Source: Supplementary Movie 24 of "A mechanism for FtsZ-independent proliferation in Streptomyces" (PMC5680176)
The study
The authors deleted the cell division gene ftsZ in Streptomyces venezuelae, a bacterium that grows from its tips as branched hyphae, and film how wild-type and mutant mycelium respond to mechanical or enzymatic damage to the cell wall.

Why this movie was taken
It belongs to the lysozyme-pulsing experiments. From its place in the series it should show ΔftsZ mutant mycelium started from fragments in a CellASIC ONIX microfluidic chamber in TSB medium at about 32 °C; its own description was not available, so strain and timing are inferred. In this protocol four 20 min lysozyme pulses are given (two at 10 µg/ml, then two at 100 µg/ml), with lysozyme-free medium between them. There is one greyscale panel, transmitted light (apparently phase contrast), with no fluorescent marker. In such images the authors read phase-dark hyphae as intact and phase-pale ones as lysed. Related movies have 5 min between frames. No clock, pulse marks or scale bar are seen in the two frames checked.

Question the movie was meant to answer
How does the mycelium respond over time to pulses of lysozyme, and does the response differ between its parts?

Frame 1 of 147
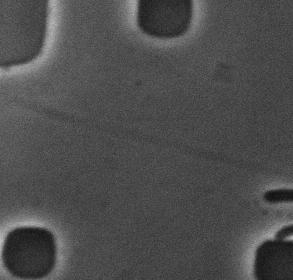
The system is a young mycelium of *Streptomyces venezuelae*, probably the ΔftsZ mutant, with only a small part in view so far. Each hypha is a turgor-pressurised tube that inserts new peptidoglycan at its tip while the older wall behind stays largely inert; branches form when new tips arise along that lateral wall. In the wild type, FtsZ builds occasional cross-walls that confine damage to one compartment. Without FtsZ these are missing, so a breach could in principle drain a long stretch of shared cytoplasm unless something else seals it. Lysozyme will test this by cutting the peptidoglycan sugar chains until turgor bursts weakened wall.

At present the visible mycelium looks intact. One blunt-ended hypha reaches into the chamber from the edge of view, uniformly phase-dark, so it still holds dense cytoplasm; its free end is probably a growing tip, though one frame cannot show growth. A second, curved hypha lies against one of the large square pillars, which belong to the chamber. I see no pale, emptied segment or bulge on either. The faint diagonal streak across the open space is too weak to identify as a hypha. Most of the chamber is still uncolonised, leaving room for growth and branching.

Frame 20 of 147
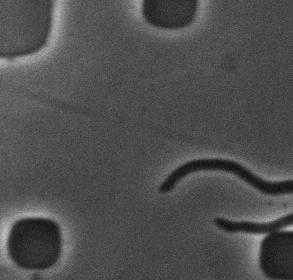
Both hyphae are extending from their tips, which confirms that the blunt free end was a growing apex. The upper hypha adds about 0.4 hyphal widths per frame at first, then speeds up to about one width per frame after its tip has turned away from its original line, a two- to threefold rise. The bends it lays down keep their place behind the advancing tip, as expected if new peptidoglycan enters at the apex and older wall becomes rigid. In *Streptomyces*, the polar protein DivIVA organises this apical synthesis; a slight asymmetry in insertion, or contact with the chamber, probably steers the curve. The lower hypha also has a live tip, which passes the pillar's corner, grows into open medium and speeds up modestly too.

The acceleration is gradual and shared, which fits maturing tips supplied by a longer cytoplasm; recovery from mild stress is also possible, and without pulse marks I cannot tell. Neither hypha branches, pales or bulges in view, so any lysozyme exposure so far has not visibly breached the wall here.

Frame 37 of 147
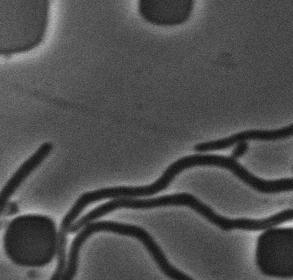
The mycelium is now spreading by both apical extension and branching, with no visible breach. The upper hypha advances steadily until its apex meets a pillar, then follows the pillar's side. Its recently built subapical wall shifts and bows as the tip presses on this obstacle, so wall near the tip is still flexible under load. The lower hypha turns to run beside it, and a third, entering from below, bends at their meeting point; contact probably steers both. Two more hyphae enter. One near the left pillar elongates fast, and a thin one above the upper hypha's bend advances at about one hyphal width per frame, so it too arrives with an active tip.

A short, blunt side branch appears late, apparently from the outer side of the upper hypha's bend. In *Streptomyces*, DivIVA seeds new tips in lateral wall and branches prefer the outer side of curved hyphae (PMC3297577), so an older region regains wall synthesis.

All free hyphae stay phase-dark; the paler stretch beside the pillar lies in its halo and cannot be read as lysis. Either lysozyme has not arrived, or the dose is tolerated.

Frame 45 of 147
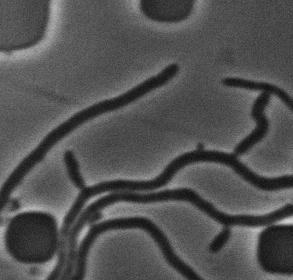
The mycelium is shifting into a branching phase, so hyphae whose side walls had been quiet are opening new growth sites. A branch appears at the upper hypha's kink beside the pillar, another on the lower hypha's outer bend, and last a small bud on the upper hypha's crest. These convex positions support the DivIVA bias raised earlier, although a late swelling on an inner side, if it is a bud, would be an exception. The new branches lengthen slowly, while the left hypha's established tip advances fast and steadily, perhaps because young apices are still building up their synthetic machinery.

The earliest branch grows into the thin hypha above it, kinks repeatedly and lifts it, so turgor-driven extension generates real force. The thin hypha, which had been elongating until this contact, now pivots without clearly lengthening: its apex has stalled, perhaps through mechanical load or through damage elsewhere along it.

Tips and lateral walls both remain intact and phase-dark. Branching is also normal during maturation, so it cannot by itself be attributed to lysozyme.

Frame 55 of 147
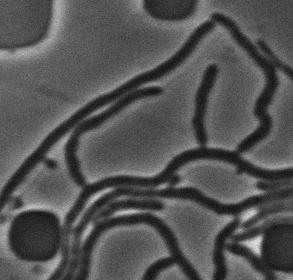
Branching now dominates: young apices accelerate and fill the gaps between older hyphae. The crest bud becomes a long hypha, and the kink branch reaches the left hypha, then turns alongside it. The force-exerting branch slips past the thin neighbour. The swelling between the lower hyphae has proved to be a branch, and new buds appear on the upper hypha's inner side, so the convex bias is only a preference. Several hyphae also invade around the right pillar.

The left hypha does the opposite. Its fast tip stops abruptly just short of a pillar, and its newly emerged bud stops too, though nothing obstructs it. Arrest at both sites suggests a hypha-wide cause, such as falling turgor from damage out of view. It stays phase-dark, so it does not meet the lysis criterion. A lysozyme pulse is possible, but neighbouring tips keep growing through it. The thin neighbour, still not elongating, may be similarly compromised.

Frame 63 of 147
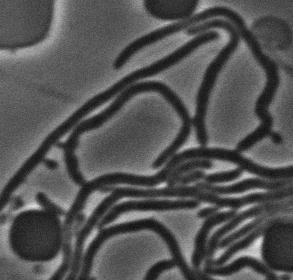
The mycelium now shows what is probably its first wall failure, while most apices keep growing. The thin hypha beyond the zigzag branch, which had not been elongating, abruptly gains a large, pale, rounded body, and its tube fades. Turgor has probably blown membrane and dilute contents out through weakened wall; a wall-deficient spheroplast is the alternative. This strengthens the suspicion that this hypha was compromised. Lysozyme could be responsible, but the damage is confined to one hypha and the pulse timing is unknown.

The left hypha's tip and bud still do not grow. It remains phase-dark, so it is arrested rather than lysed. A lower branch also stops after an early advance, perhaps blocked by the neighbour ahead.

Elsewhere the zigzag branch runs steadily past the arrested tip, while the kink branch and its neighbour turn at contact with other hyphae. New buds open, and the inner branches lengthen into a crowded bundle, so wall synthesis and turgor persist there.

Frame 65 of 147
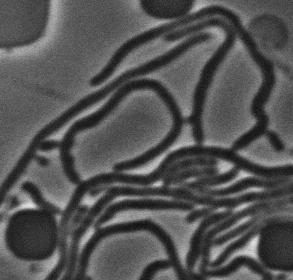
The mycelium is still driven by pressurised tips, and its new branches are now pressing their neighbours apart. One bud on the kink branch's left flank grows across to the arrested left hypha, which gains a kink where they meet. Another bud bridges the narrow space between the crest branch and the kink branch, and that gap widens. The kink branch's own tip, having turned back at the crest branch, reaches the upper hypha and runs along it, while the zigzag and crest branches advance steadily past the arrested tip.

The left hypha's tip and bud remain stopped. Its tube also looks slightly narrower and its apex fainter, which would fit falling turgor, although a focus shift could contribute. It is still dark enough not to count as lysed.

The pale sphere keeps its size and its tube stays faint, so the failed hypha shows no recovery. This persistence suggests a membrane-bounded remnant, but a spheroplast remains possible. The failure has not spread to other visible hyphae.

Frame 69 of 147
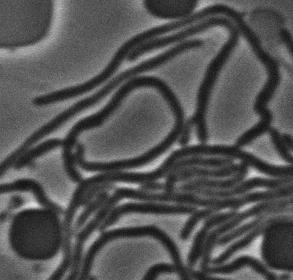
The mycelium keeps its wall synthesis and turgor, and its apices respond to obstacles by turning rather than stopping. The zigzag branch advances by nearly equal steps into open medium. The kink branch runs along the upper hypha to its own base, then turns up inside it, almost closing a loop. The bridging bud, which grew from the crest branch, bends sideways on meeting the kink branch, so the bridge was contact rather than fusion. Inner tips likewise fold into a denser coil, probably steered by confinement.

The left hypha still does not grow, and its apical tube loses part of its phase-darkness within about two frames, then holds at that intermediate grey. The kink branch's flank bud pushes its lower part outward and then turns along it, while the stalled apex is drawn back slightly. It behaves as a passive tube, thinner and paler than its neighbours; this strengthens the case for lost turgor and diluted contents but is not clear lysis.

The pale remnant persists, its lower outline weaker as an intact hypha arrives beside it. Steady growth elsewhere gives no sign of a mycelium-wide lysozyme response.

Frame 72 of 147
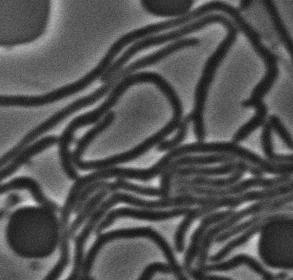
The mycelium is still in turgor-driven growth, with no lysozyme breach among the clearly visible hyphae. The zigzag branch keeps its even pace and leaves the view, while the kink branch's tip folds back into its own loop without slowing much. The bridging bud curls under the kink branch. A new bud breaks through the convex side of a bend on the zigzag branch, so an older wall region has probably acquired a DivIVA-marked apex.

The crest branch grows onto the left hypha, whose tube becomes hard to follow at their contact, perhaps through overlap and displacement. The left hypha's own tip and bud still add nothing, so the arrest persists while its neighbours grow.

Near the failed hypha, the pale body loses its round outline and becomes a wedge as an intact hypha advances beside it. Such easy deformation favours a soft remnant or wall-less spheroplast rather than a walled cell. In the crowded bundle, inner hyphae lengthen and part, opening clearer gaps, which fits continued pushing.

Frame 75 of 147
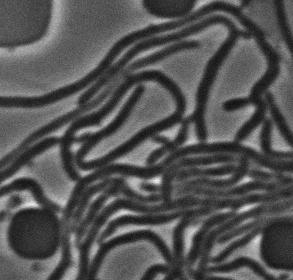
The mycelium is combining steady elongation of established tips with ignition of new ones, so turgor and wall synthesis are intact in nearly all visible hyphae. The kink branch's apex advances evenly up the inside of its own loop. The zigzag branch's bud starts slowly, then takes larger steps and becomes a full-width branch, consistent with a young apex still assembling its DivIVA-linked synthetic machinery.

Another bud opens on the crest branch's bend and pushes toward the zigzag branch as the gap there widens. On the inner side of the kink branch's shaft, opposite its flank branch, a small bud opens and soon touches the folded-back part of the same hypha; short branches also appear beside the bridging bud, although crossings hide some origins. In the bundle, a blunt dark tip enters a clear gap late, perhaps a new apex or one rising into focus.

The crest branch's tip emerges alongside the left hypha, so contact hid that tube rather than breaking it. The left hypha's own apex remains arrested and paler than its neighbours. The failed hypha shows no recovery, and no new breach appears, so there is still no mycelium-wide lysozyme response.

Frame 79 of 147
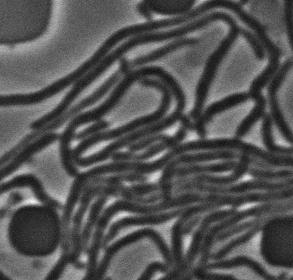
Turgor-driven growth is now remodelling the mycelium by buckling as well as elongation. The kink branch's apex grows straight until it meets the inside of its own arch, then turns along it and curls back. As it does so, its shaft swings across the loop to lie near the opposite limb. A blocked tip that keeps adding wall length would bend its flexible older part this way. The bud on the inner side of its shaft, deflected by that folded part, now lengthens between the two as a short side branch.

The zigzag branch's bud likewise spans the gap to the crest branch, then bows and leaves a bend in that shaft. The crest branch's own tip moves steadily along the left hypha, and its bud lengthens beside the zigzag branch. Another bud emerges near the upper pillar, and short branches fill the space beneath the kink branch's loop.

The left hypha remains arrested and thin. A short stub from the loop's shoulder crosses its line, and at the end of the interval the tube behind the stub is clearly fainter while the apical piece is still visible. Its slow loss of density is therefore deepening; no other hypha visibly lyses.

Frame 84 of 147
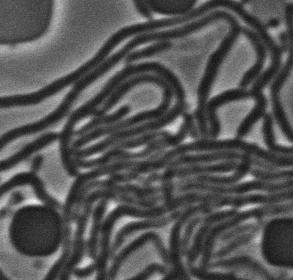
The left hypha finally lyses after its long arrest. Already grey, it pales along its whole visible length, from the stalled apex back to the edge of view, leaving only a faint ghost within the first two frames of this interval. Loss of dense cytoplasm over such a length fits one continuous compartment without cross-walls, as expected if this is ΔftsZ.

Its neighbours stay dark and keep growing, so the damage remains within that hypha. The loop's shoulder stub turns and elongates along the vacated space. The kink branch's apex follows the inside of its own arch round to the crowded limb and slips among the hyphae there. A different tip then emerges into the loop's lumen: the inner side branch of the kink branch, which now grows up beneath the arch. The crest branch's tip leaves view, and the zigzag's bud turns along the crest shaft it met. A new bud rises from the lower-left hypha.

Some hyphae near the right pillar also pale; this could be lysis or defocus. A lysozyme pulse could have finished weakened wall, but its timing is unknown.

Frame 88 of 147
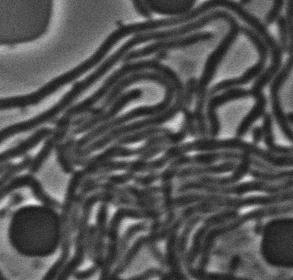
The mycelium shows mixed fates: most apices still build wall under turgor, while damage near the right pillar probably deepens. The hyphae that paled there fade further into grey background over several frames, and another dark one below them fades away too, favouring lysis over defocus, although displacement out of focus remains possible. A dark tip then enters the cleared space, so intact growth continues beside the loss.

The inner side branch lengthens quickly beneath the arch, at roughly half a hyphal width per frame. The lower-left hypha's bud elongates steadily to meet the kink branch's shaft. That shaft, at first a smooth arc, becomes pinched and uneven there. Pushing could deform it, but grey material also fills the gaps just inside, so crowded hyphae stacking above one another or local wall failure are alternatives.

The shoulder stub extends along the crest branch, whose own bud, after growing down inside the zigzag branch, turns across to the crest shaft; another tip rises beside that shaft. New buds open on the zigzag branch's convex bend and on the kink branch's arch, so lateral walls still start new growth sites. Any lysozyme effect remains patchy.

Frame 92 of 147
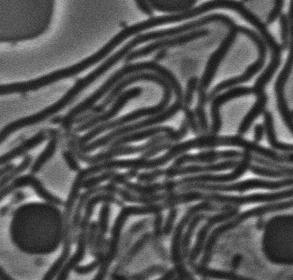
The mycelium has probably switched from spreading to stress: several exposed tips stop together. The inner side branch beneath the arch, which had been lengthening fast, the shoulder stub, the tip beside the crest shaft and the dark tip near the right pillar add no clear length, and the newest buds stay short. Arrest in so many places within about a frame or two suggests a shared cause, with a lysozyme pulse now a better candidate, though its timing is unknown.

The kink branch's pinched shaft then loses its dark middle between two frames. Grey material remains there, with a short dark stump below. A stretch slipping under or out of the focal plane as crowded hyphae shift is at least as likely as local wall failure, because its neighbours stay dark and the focus changes slightly at this time.

Oblique hyphae below the bundle also fade. The bundle itself separates into more distinct strands, partly because focus sharpens, so this is not clear evidence of movement. Most larger hyphae stay phase-dark, so arrest is broader than lysis.

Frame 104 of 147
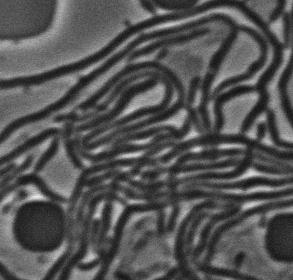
The mycelium stays mostly in growth arrest, with one sign of restart. The shoulder stub, the tip beside the crest shaft, the dark tip near the right pillar and the small bud on the zigzag branch add no clear length. The inner side branch of the kink branch also stands still for roughly a dozen frames, then in the last few lengthens toward the inside of the arch. It has therefore kept turgor and wall synthesis, as expected if stress stopped growth temporarily. Removal of lysozyme could allow this, but pulse timing remains unknown.

The kink branch's pinched shaft becomes dark again, and the nearby corner of the lower-left hypha pales and then darkens. Emptied hyphae would not normally refill so quickly, so both were probably moving out of focus in a crowded stack.

The oblique hyphae below the bundle instead remain as pale, irregular remnants, favouring lysis there. A narrow pale break appears late in the thick crest branch and shifts along its shaft over successive frames, so it is not a fixed rupture; a gap moving within the cytoplasm, or another hypha sliding across, could explain it. Most other hyphae remain phase-dark, although their contrast begins to slip.

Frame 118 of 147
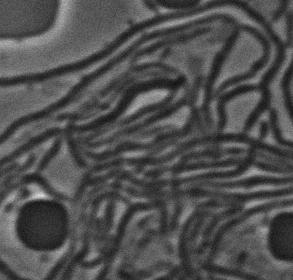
The mycelium is now losing density almost everywhere, while one young side branch keeps growing. The inner side branch of the kink branch, which had just restarted, extends quickly along the inside of the arch, then slows as it reaches and crosses the far limb, ending in a dense, dark tip. It therefore keeps turgor and wall synthesis, and its darkness hardly changes.

Around it, the arch, the crowded bundle, the lower-left hyphae and even the large outer zigzag branch all lose about a fifth to a third of their contrast. A slight loss of focus contributes, but the side branch, seen through the same optics, loses less than a tenth. So wide and gradual a decline suggests slow leakage or dilution of cytoplasm through weakened wall rather than one local rupture; the arch fades most.

If the side branch once shared cytoplasm with the parent shaft from which it grew, something has sealed between them. In *S. coelicolor*, *ftsZ* mutants lack cross-walls but still make cross-membranes, and membranes without wall can block diffusion (PMC4909990). The crest branch's pale break keeps shifting and then disappears, arguing against lasting rupture. Lysozyme could explain this loss, but no pulse is marked.

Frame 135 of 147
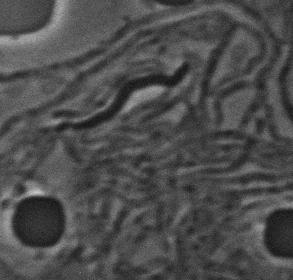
The mycelium is now losing cytoplasm almost everywhere, while one side branch survives. The bundle, the outer zigzag branch, the upper hypha and the arch fade together and steadily to mottled outlines. The kink branch's flank branch and the neighbouring lower-left bud behave differently: after a slow decline, they pale sharply within about two frames, so a final breach probably ended them. The inner side branch instead stays sharply phase-dark, and its tip still creeps forward and bends, so it keeps turgor and wall synthesis. With this branch and the pillars still crisp, defocus cannot explain the loss.

The general fading is gradual, unlike the left hypha's final lysis, which suggests progressive leakage through weakened wall. The later, stronger lysozyme pulses could cause this, although no pulse is marked.

The survivor's dark contents run back to the junction where the inner side branch and the flank branch leave the kink branch's shaft, and stop there as the shaft and flank branch empty. If they shared cytoplasm, a membrane seal at this branch point probably protects the survivor without an FtsZ cross-wall; crowding hides part of its base, so a crossing cannot be excluded. The straight crest branch and a hypha at the far edge keep more density than the rest.

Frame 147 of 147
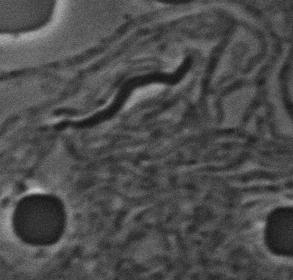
The mycelium ends with nearly all of its hyphae drained and one short side branch still alive. Most of the loss is already complete: the outer and lower-left hyphae fade only a little more, and the bundle remains mottled grey, consistent with slow leakage through weakened, unrepaired wall. The straight crest branch and the hypha at the far edge pale slightly further but keep an outline. No lost hypha regains density or sends out a new tip.

The survivor stays densely phase-dark along its length, and its apex creeps forward by about half a hyphal width over the interval, so it probably retains turgor and some wall synthesis. Its dark contents end at the same place throughout, at the pale junction with its parent shaft and the emptied flank branch. Such a stable limit supports a sealed membrane rather than ongoing drainage. A short hyphal piece lying against its base also stays partly dark.

Damage is therefore uneven: survival here need not require an FtsZ cross-wall if this is ΔftsZ. Without pulse marks, lysozyme remains the likely but unproven cause.

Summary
*Streptomyces* hyphae add wall at turgor-driven tips and start branches from older lateral wall; lysozyme weakens that wall. Times assume 5 min per frame, as in related movies. Until about 3.7 h (frames 1-45) tips extended and branching began. By 4.5-6.5 h (frames 55-79) branches filled the space, and tips turned at obstacles and bent neighbouring hyphae. Damage was local at first: one thin hypha, whose tip had stalled, probably burst at 4.8 h (frame 59), and the left hypha, arrested from 3.9 h (frame 48), turned greyer near 5.4 h and emptied along its visible length at about 6.6 h (frames 79-81). At about 7.3 h (frame 88) many tips stopped together, while most hyphae stayed phase-dark. One young side branch, born at about 6 h (frames 73-75) on the inner side of the kink branch, restarted at 8.4 h (frame 102). From about 8.6 h (frame 104) nearly all other hyphae faded progressively to the end (12.2 h). The side branch stayed densely dark, its tip still creeping forward, so it probably kept turgor and some wall synthesis. Its contents end at the junction with its emptied parent, perhaps at a membrane seal.

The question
The movie answers partly. It clearly shows a staged, uneven response: growth and branching (frames 1-79), isolated lysis (59, 79-81), widespread arrest with most hyphae intact (88-101), then a mycelium-wide fading that leaves about a quarter to a half of the starting contrast, against about nine tenths in the one survivor (104-147). Parts therefore differ: a young side branch with an active tip outlasts its own parent shaft and the crowded hyphae. Other tips and young buds were lost, so being apical or young is not enough. Crowding and focus obscure some cases; one shaft paled and darkened again (frames 92-104). No pulse marks are visible, so no stage can be assigned to 10 or 100 µg/ml, and strain, frame interval and lysozyme as cause remain inferred. The companion ΔftsZ pulse movie (Supplementary Movie 20) shows a similar slowing of tips before widespread loss, and there surviving pieces regrow. Without an untreated or wild-type comparison, the effect of losing FtsZ is untested here.

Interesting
1. Growth arrest came well before lysis. The left hypha's tip and bud stopped about 30 frames before it emptied, and many tips stopped at frame 88, over a dozen frames before general fading. This could reflect falling turgor or a wall-stress response halting tip synthesis. I am confident of the order, unsure of the cause. Test with marked pulses, a fluorescent wall-synthesis label, tagged DivIVA and mild osmotic shocks.

2. Loss had two speeds: the left hypha, already grey, emptied in about two frames, and the flank branch paled sharply near frame 127, while other hyphae faded over tens of frames. Rupture versus slow leakage, or gradual autolysis, could explain this. Fairly sure, because the survivor kept its contrast through the same optics. Test with cytoplasmic fluorescent protein, a membrane-impermeant DNA dye and autolysin mutants.

3. The survivor's dark contents kept a stable boundary at its branch point. A membrane seal is the simplest reading: *S. coelicolor* *ftsZ* mutants form cross-membranes without cross-walls, and in tests in *S. coelicolor* membranes without wall often block diffusion (PMC4909990). A remnant partition or a hidden crossing remains possible. Moderate confidence. Test with a membrane dye, photobleaching across the boundary, lineage tracing at higher magnification and electron microscopy.

